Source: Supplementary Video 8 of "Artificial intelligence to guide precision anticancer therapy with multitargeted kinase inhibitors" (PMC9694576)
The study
The authors use a graph-based deep learning system, CancerOmicsNet, to predict how cancer cell lines respond to kinase inhibitors, then test selected drug and cell line pairs by live imaging and counting of cells.

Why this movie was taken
It records one of the six tested pairs. HCC70 cells (human triple-negative breast ductal carcinoma) were transduced with the Incucyte Nuclight Red lentivirus, which labels nuclei red; red nuclei are counted to follow cell number. The grey background is the transmitted-light image. Cells were seeded in 384-well plates, left overnight, then given PI-103, a multi-targeted PI3K inhibitor, at 10 µM (the caption's "10 μm" is a concentration). A separate movie, Video 9, shows HCC70 with the vehicle DMSO. Single panel, IncuCyte S3, 10× objective. The printed clock runs from 0 to 3 days; frames are probably about 2 h apart, judging from the frame count. Scale bar 400 µm; field 1.75 × 1.29 mm.

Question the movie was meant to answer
How do the number and appearance of HCC70 cells change, if at all, over three days with 10 µM PI-103?

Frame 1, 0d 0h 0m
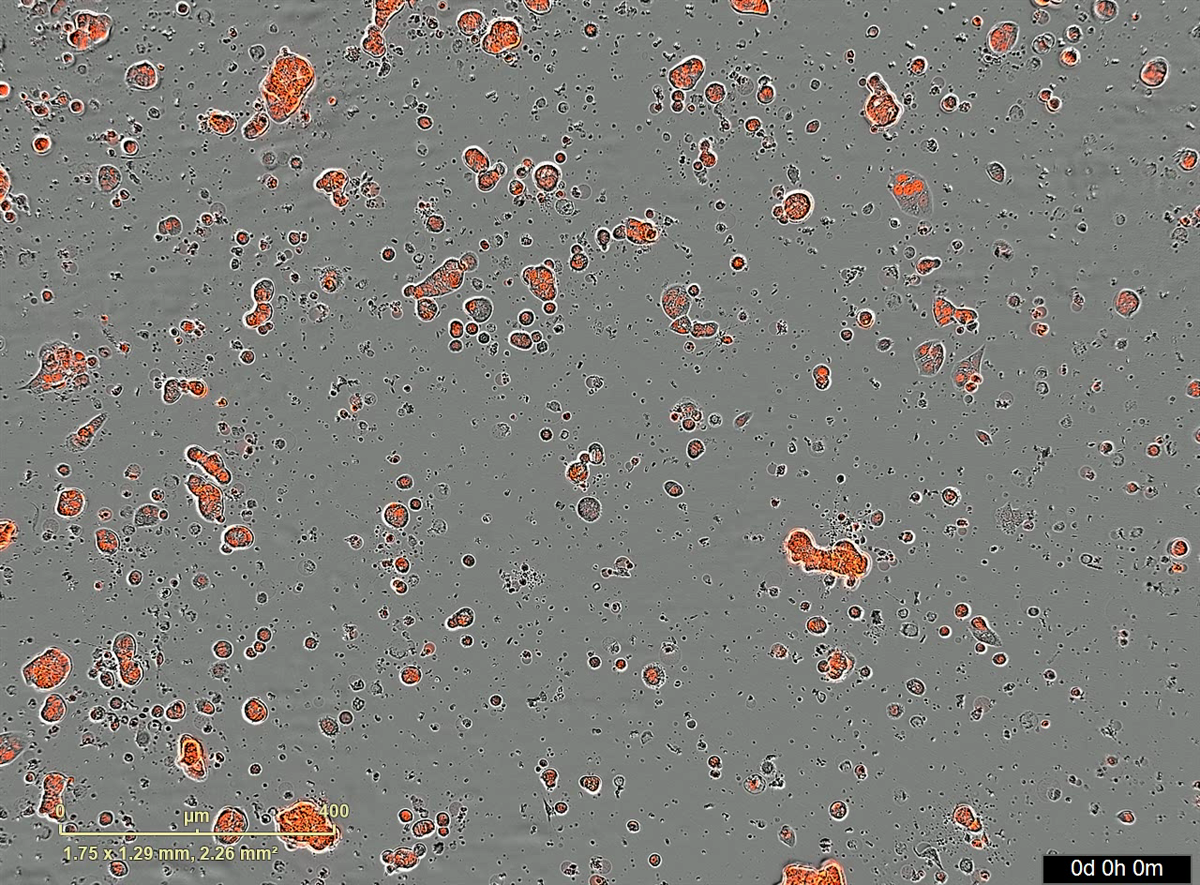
HCC70 cells are basal-like, triple-negative breast carcinoma cells that normally settle on plastic, spread and link into cohesive sheets. They are PTEN-null (PMC7411640), so PIP3 builds up and probably keeps Akt and mTOR signalling high, supporting protein synthesis, cell-cycle entry and survival. PI-103 blocks PI3K, mTOR and DNA-PK (PMC8582108). The experiment therefore asks whether these cells stop dividing, die, or carry on when that drive is cut at 10 µM, a dose high enough that other kinases may also be hit.

At the start the culture is sparse and poorly spread. Most labelled cells are round and phase-bright, alone or packed into compact clumps with smooth outlines; only a few have flattened or drawn out into tapered shapes. The vehicle-treated HCC70 well at its own 0 h carries about twice the labelled area and already has many more flat islands, so the two wells differ from the first frame, through seeding, early drug action or both. Nuclear label fills many clumps almost entirely, so overlapping nuclei will make counts there unreliable.

Many small round bodies and fragments, often with little or no label, lie between the clumps. They are probably cells that died during handling, transduction or seeding. How long PI-103 had been present by 0 h is not stated, so later death must be judged against this starting debris.

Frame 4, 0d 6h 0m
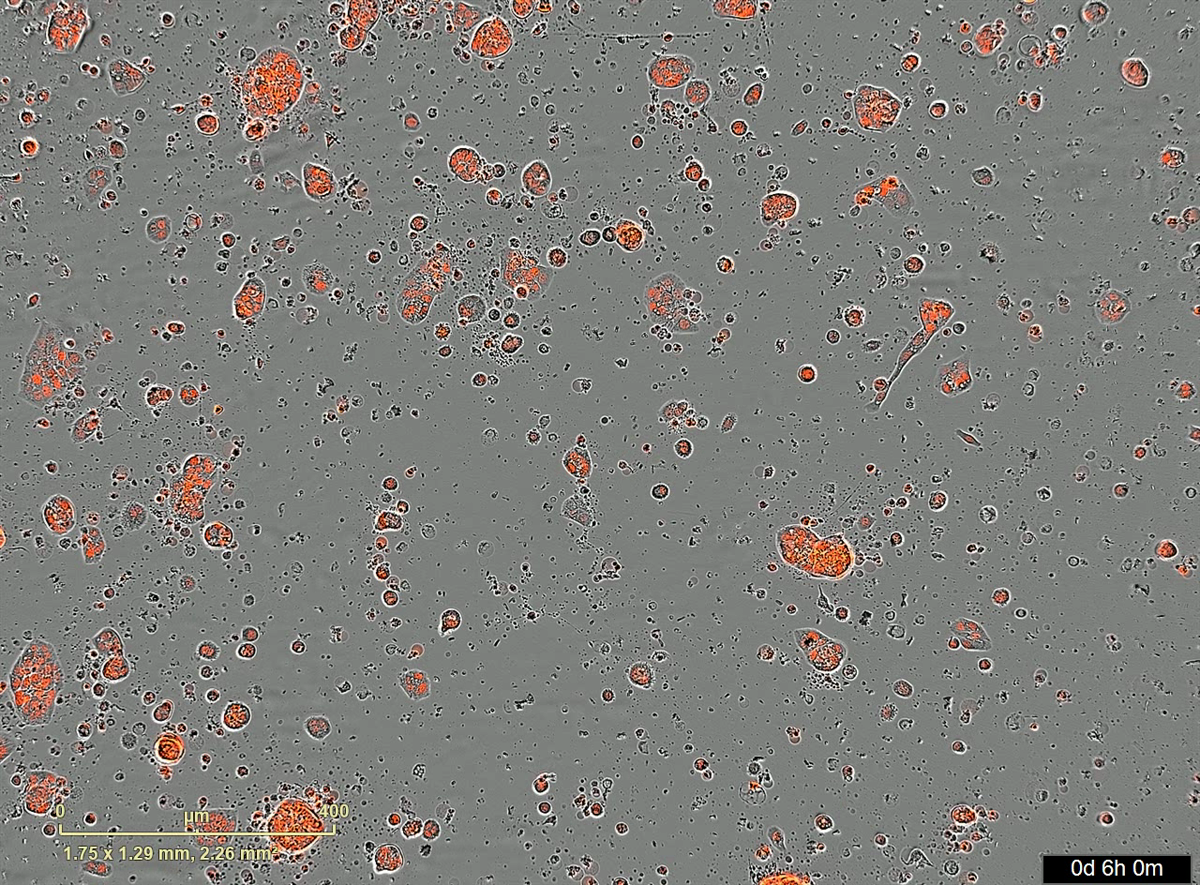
The HCC70 cells are still attaching, spreading and rearranging, so 10 µM PI-103 has not stopped adhesion or movement in these first hours, though it may already limit them. Several clumps flatten into thin islands, in which the nuclear label separates into distinct patches, so its weaker look probably reflects spreading rather than reporter loss. Touching clumps merge: two elongated ones become a single island by about 4 h, and a large clump near the lower left absorbs a smaller neighbour and doubles its labelled area to about 4,400 µm². The large dumbbell-shaped clump thickens and fills in its waist, as expected when cell–cell adhesion and cortical tension minimise exposed surface. One narrow group beside a clump tapers, then joins it as a long strand.

Many clumps were thus simply still settling. Vehicle-treated HCC70 cells go further by the same clock, sending out arms that already link islands; here islands stay separate and blunt-edged. Losing PIP3-driven protrusion could explain that, but this well also started sparser.

In a flat island at upper right, the labelled cells round into bright bodies by 2 h while a thin sheet stays spread beside them, an early sign of damage there. Many single cells stay round, and I see no widespread collapse and no clear divisions.

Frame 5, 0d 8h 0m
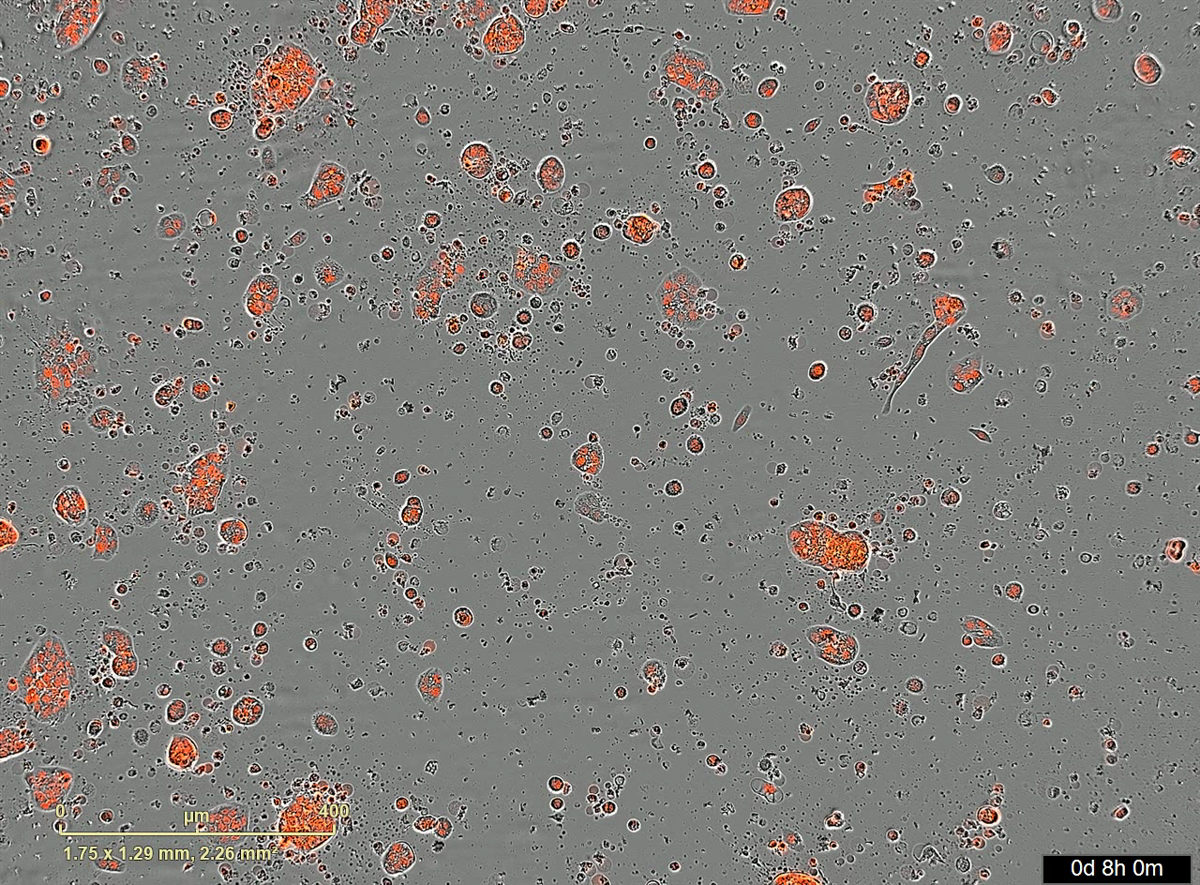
The HCC70 cells keep converting compact clumps into adherent islands, so the machinery for attachment, actin-driven spreading and merging of islands still works at 8 h under PI-103. The large lower-left island broadens within a thin cytoplasmic margin, and a nearby two-lobed clump flattens. An irregular island above them becomes angular, as expected if adhesions at its corners now pull against actomyosin tension. Near the top, a larger clump and its small neighbour lie together within one outline. The long strand stays stretched.

Spreading is not uniform. The flat island at the left edge becomes ragged and granular. The branched group at upper right loses much of its broad, thin sheet, and its labelled cells remain rounded and bright, so this is more than simple edge movement. These changes could begin with loss of PIP3-supported Rac activity, or these groups may simply be damaged; one interval cannot separate them. Debris persists around rounded clumps, but I see no clear divisions or mass detachment. Nuclear label in spreading islands still resolves into more separate patches, which would raise counts without proliferation.

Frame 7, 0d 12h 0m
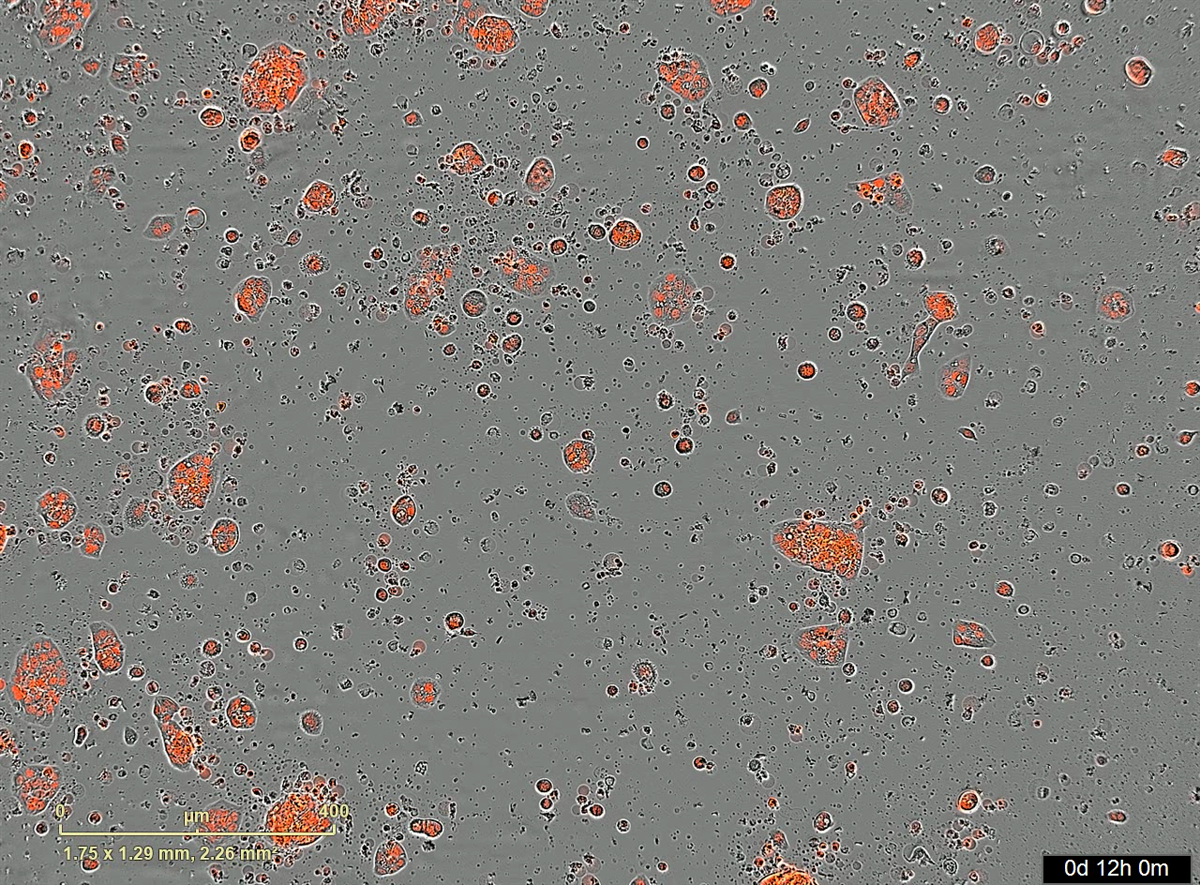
The HCC70 cells still join and spread as groups at 12 h, so PI-103 has not shut down adhesion or actin remodelling. The formerly dumbbell-shaped clump broadens into an angular island with a thin margin, its labelled area now about 5,400 µm² against 3,900 µm² at the start, and the clump below it flattens too. Near the lower left, a round clump and its small neighbour make contact by 10 h and are drawn into one tapered group by 12 h, probably through cadherin junctions.

The ragged left-edge island now has a clearer outline, so its change looks like an ordinary protrusion–retraction cycle. The branched group also regains a thin sheet, but its labelled cells stay rounded and separate on top of or beside it, so only part of that group has recovered. The long strand keeps its reach until 10 h and then shortens sharply, as expected if its tip loses adhesion and actomyosin pulls it in; one such retraction cannot be pinned on PI3K loss. I see no clear divisions or mass detachment, and debris remains abundant.

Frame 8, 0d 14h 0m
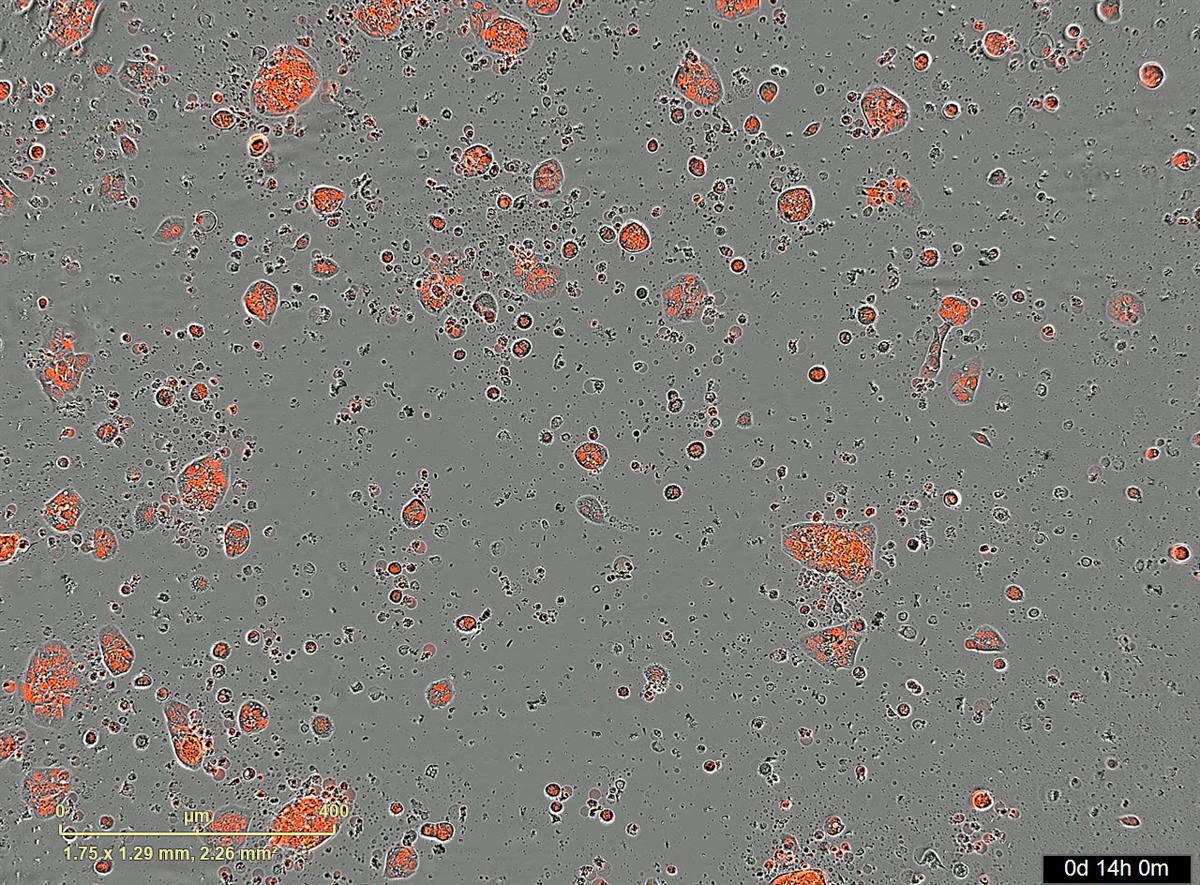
The HCC70 cells mostly consolidate islands they have already formed, with little net growth or loss. In the recently joined tapered group at lower left, the narrow waist fills in and the two parts now share a smoother outline, as expected if cadherin junctions extend and actomyosin tension evens out the border. A nearby round clump becomes angular, and the flat island below the large right-hand one draws into a triangle, so the cells can still pull on their adhesions under PI-103. The large right-hand island itself is broader than at any earlier time, about 6,100 µm² of labelled area.

The shortened strand neither regrows nor retracts much further, and the branched group keeps its thin sheet. Small pale spots within some clumps might be vacuoles, but gaps between overlapping cells could look the same.

I see no clear divisions or mass detachment. Vehicle-treated HCC70 cells at the same clock have linked into long, branching sheets, whereas these islands stay isolated. In glioblastoma cells PI-103 slows movement and seems to reduce spreading (PMC4488267), so it probably restrains spreading and linking here too, although the sparser seeding of this well also makes contact less likely.

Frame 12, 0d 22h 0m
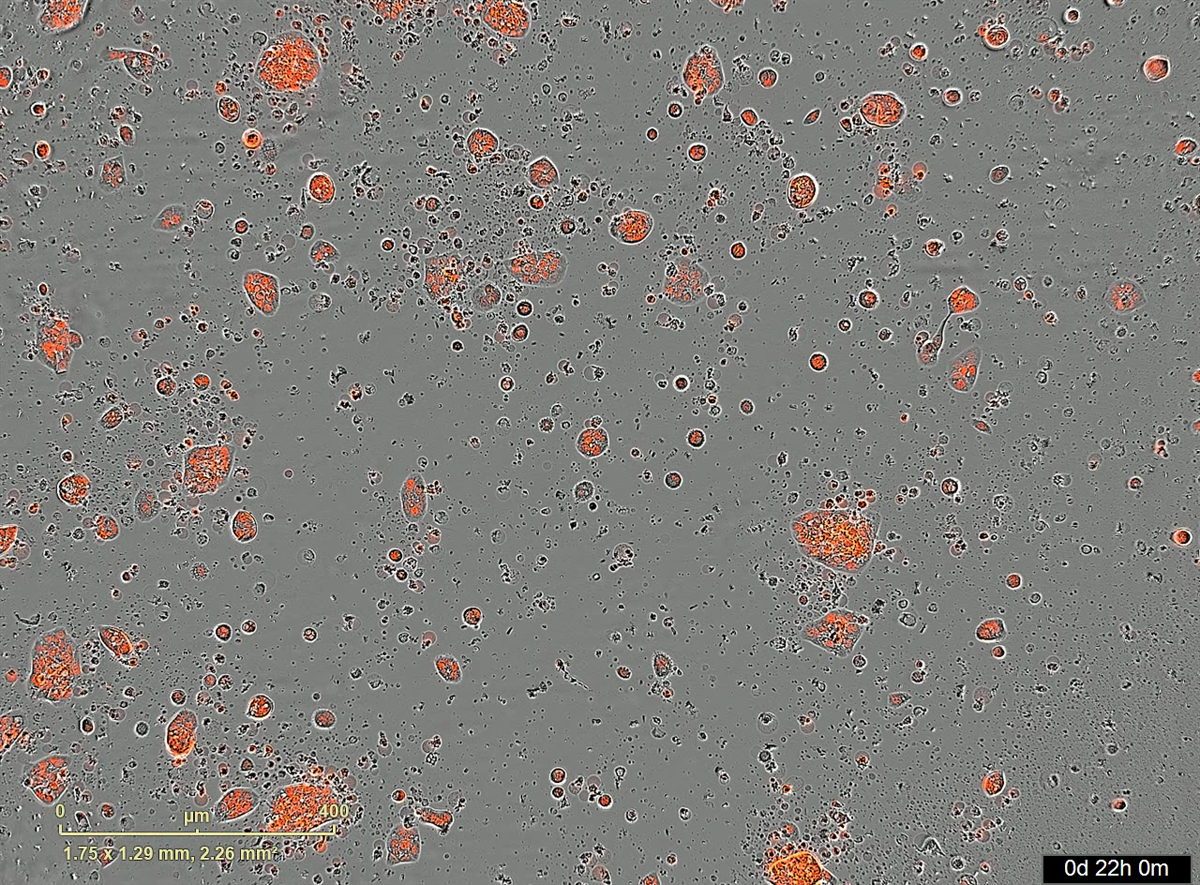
The HCC70 islands remain contractile at 22 h, but spreading has passed its peak and one group now appears to die. The branched group at upper right, whose labelled cells were already rounded, loses its thin sheet over several frames and ends as scattered labelled bodies, some pale and swollen: disintegration rather than another retraction. PI3K/mTOR loss could have removed its survival signalling, but one group cannot establish that.

Elsewhere, the tapered lower-left group shortens steadily into a compact oval by 20 h, as expected if cadherin adhesion and cortical tension outweigh its hold on the plastic. Its neighbour beside the large island rounds, then stretches into a spindle by 22 h, while a formerly round clump nearer the centre flattens into a long oval, so spreading still works. The shortened strand thins to a tether with a swollen end, probably as its contents draw into the end.

Small bodies gather more densely around some large islands, suggesting continued shedding. Labelled area in the field is now about 9% below its 10 h maximum, so retraction or loss has begun to exceed spreading. I see no clear divisions.

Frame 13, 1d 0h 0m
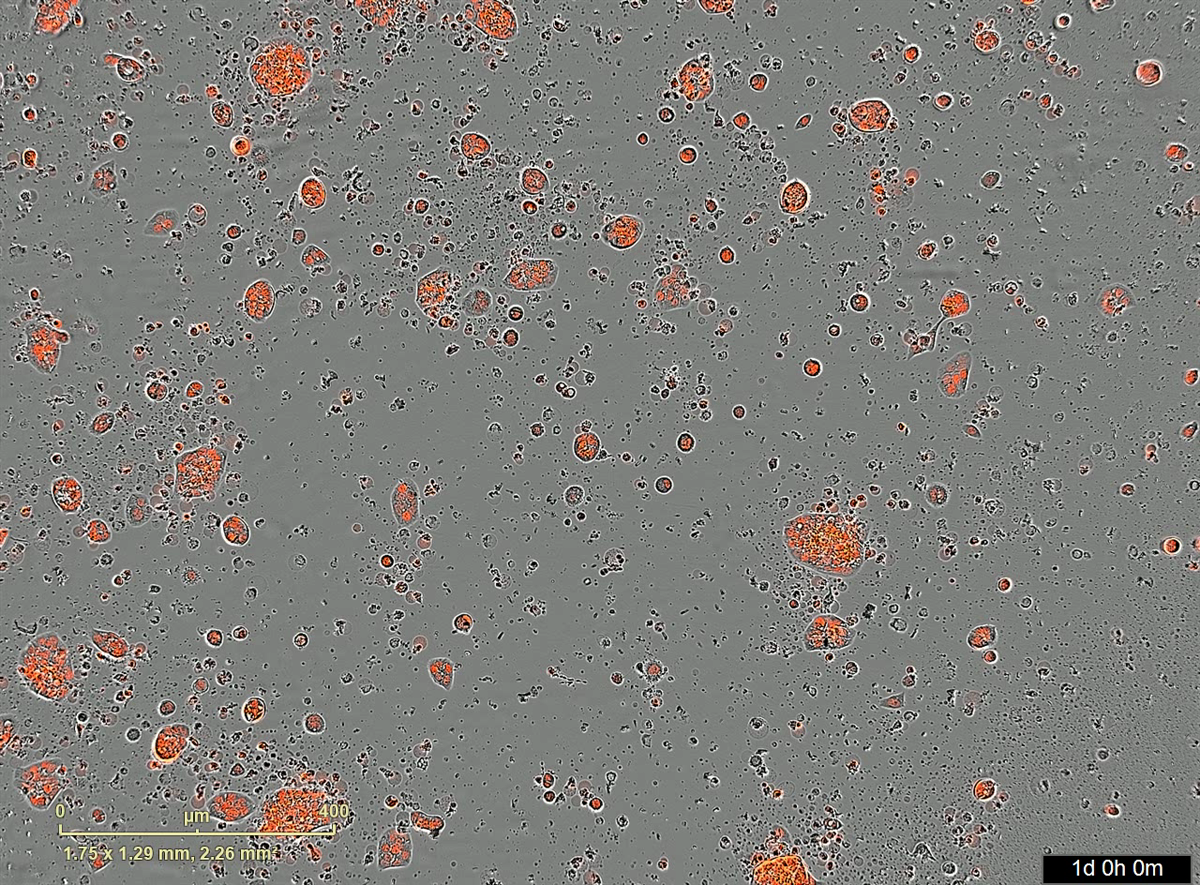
The HCC70 cells mostly hold their ground at 24 h, rounding island borders rather than gaining area. The large left-edge island changes from a ragged block to a smoother oval, and the small island below the large right-hand one draws in its corners and becomes compact. These changes suggest that cadherin-linked actomyosin tension is still intact while edge protrusion is weak. PI-103 could favour that balance by lowering PIP3-driven Rac activity, but spread cells also retract without the drug.

The spindle beside the left-edge island stays stretched, so loss of spreading is not general. The tethered group's swollen lower end shrinks to a tapered point, probably through further retraction. The branched group remains as scattered labelled bodies without re-forming a sheet, which supports its death. An island near the centre loses much of its thin margin, but could still recover. I see no clear divisions; label persists in most islands, so one day of 10 µM PI-103 has not caused wholesale killing.

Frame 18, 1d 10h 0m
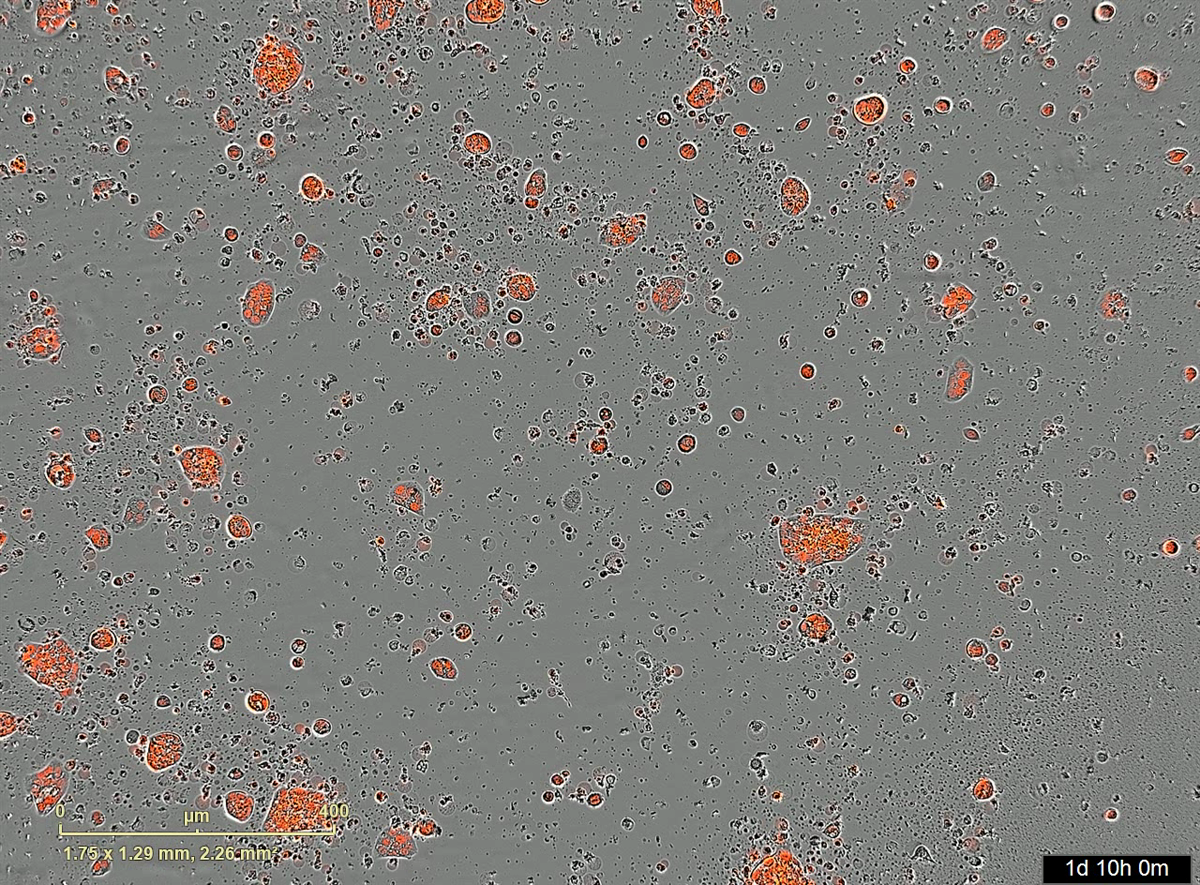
The HCC70 culture now loses spread area and some small groups, with death or shedding outpacing any growth: labelled area in the field falls by about 13% in these ten hours. A round clump near the centre erodes stepwise. Bright labelled bodies break from one side by 1d 4h, the rest briefly re-spreads into a pointed shape by 1d 8h, and only a small core beside loose bodies remains at 1d 10h. To the left of it, a broad island beside debris shrinks to a small bright core ringed by rounded bodies. A small clump at lower right becomes a few separate bodies, and a round one at the left edge develops a knobbly, blebbed-looking border. Losing PI3K/mTOR survival signalling probably contributes; in other basal-like lines PI3K inhibition triggers caspase activity, while rapamycin only slows growth (PMC2656897). There is no death marker here.

Surviving groups stay contractile. The tethered group pulls in its tether and becomes angular, the spindle beside the left-edge island rounds up, and a flat island left of centre contracts into a compact ball. Yet the left-edge island draws out a pointed corner, so adhesion and traction persist. The central island that had lost its margin regains a clearer edge, showing that retraction is sometimes reversible.

The largest islands keep their label but shrink, and I see no clear divisions. This fits growth suppression with patchy loss.

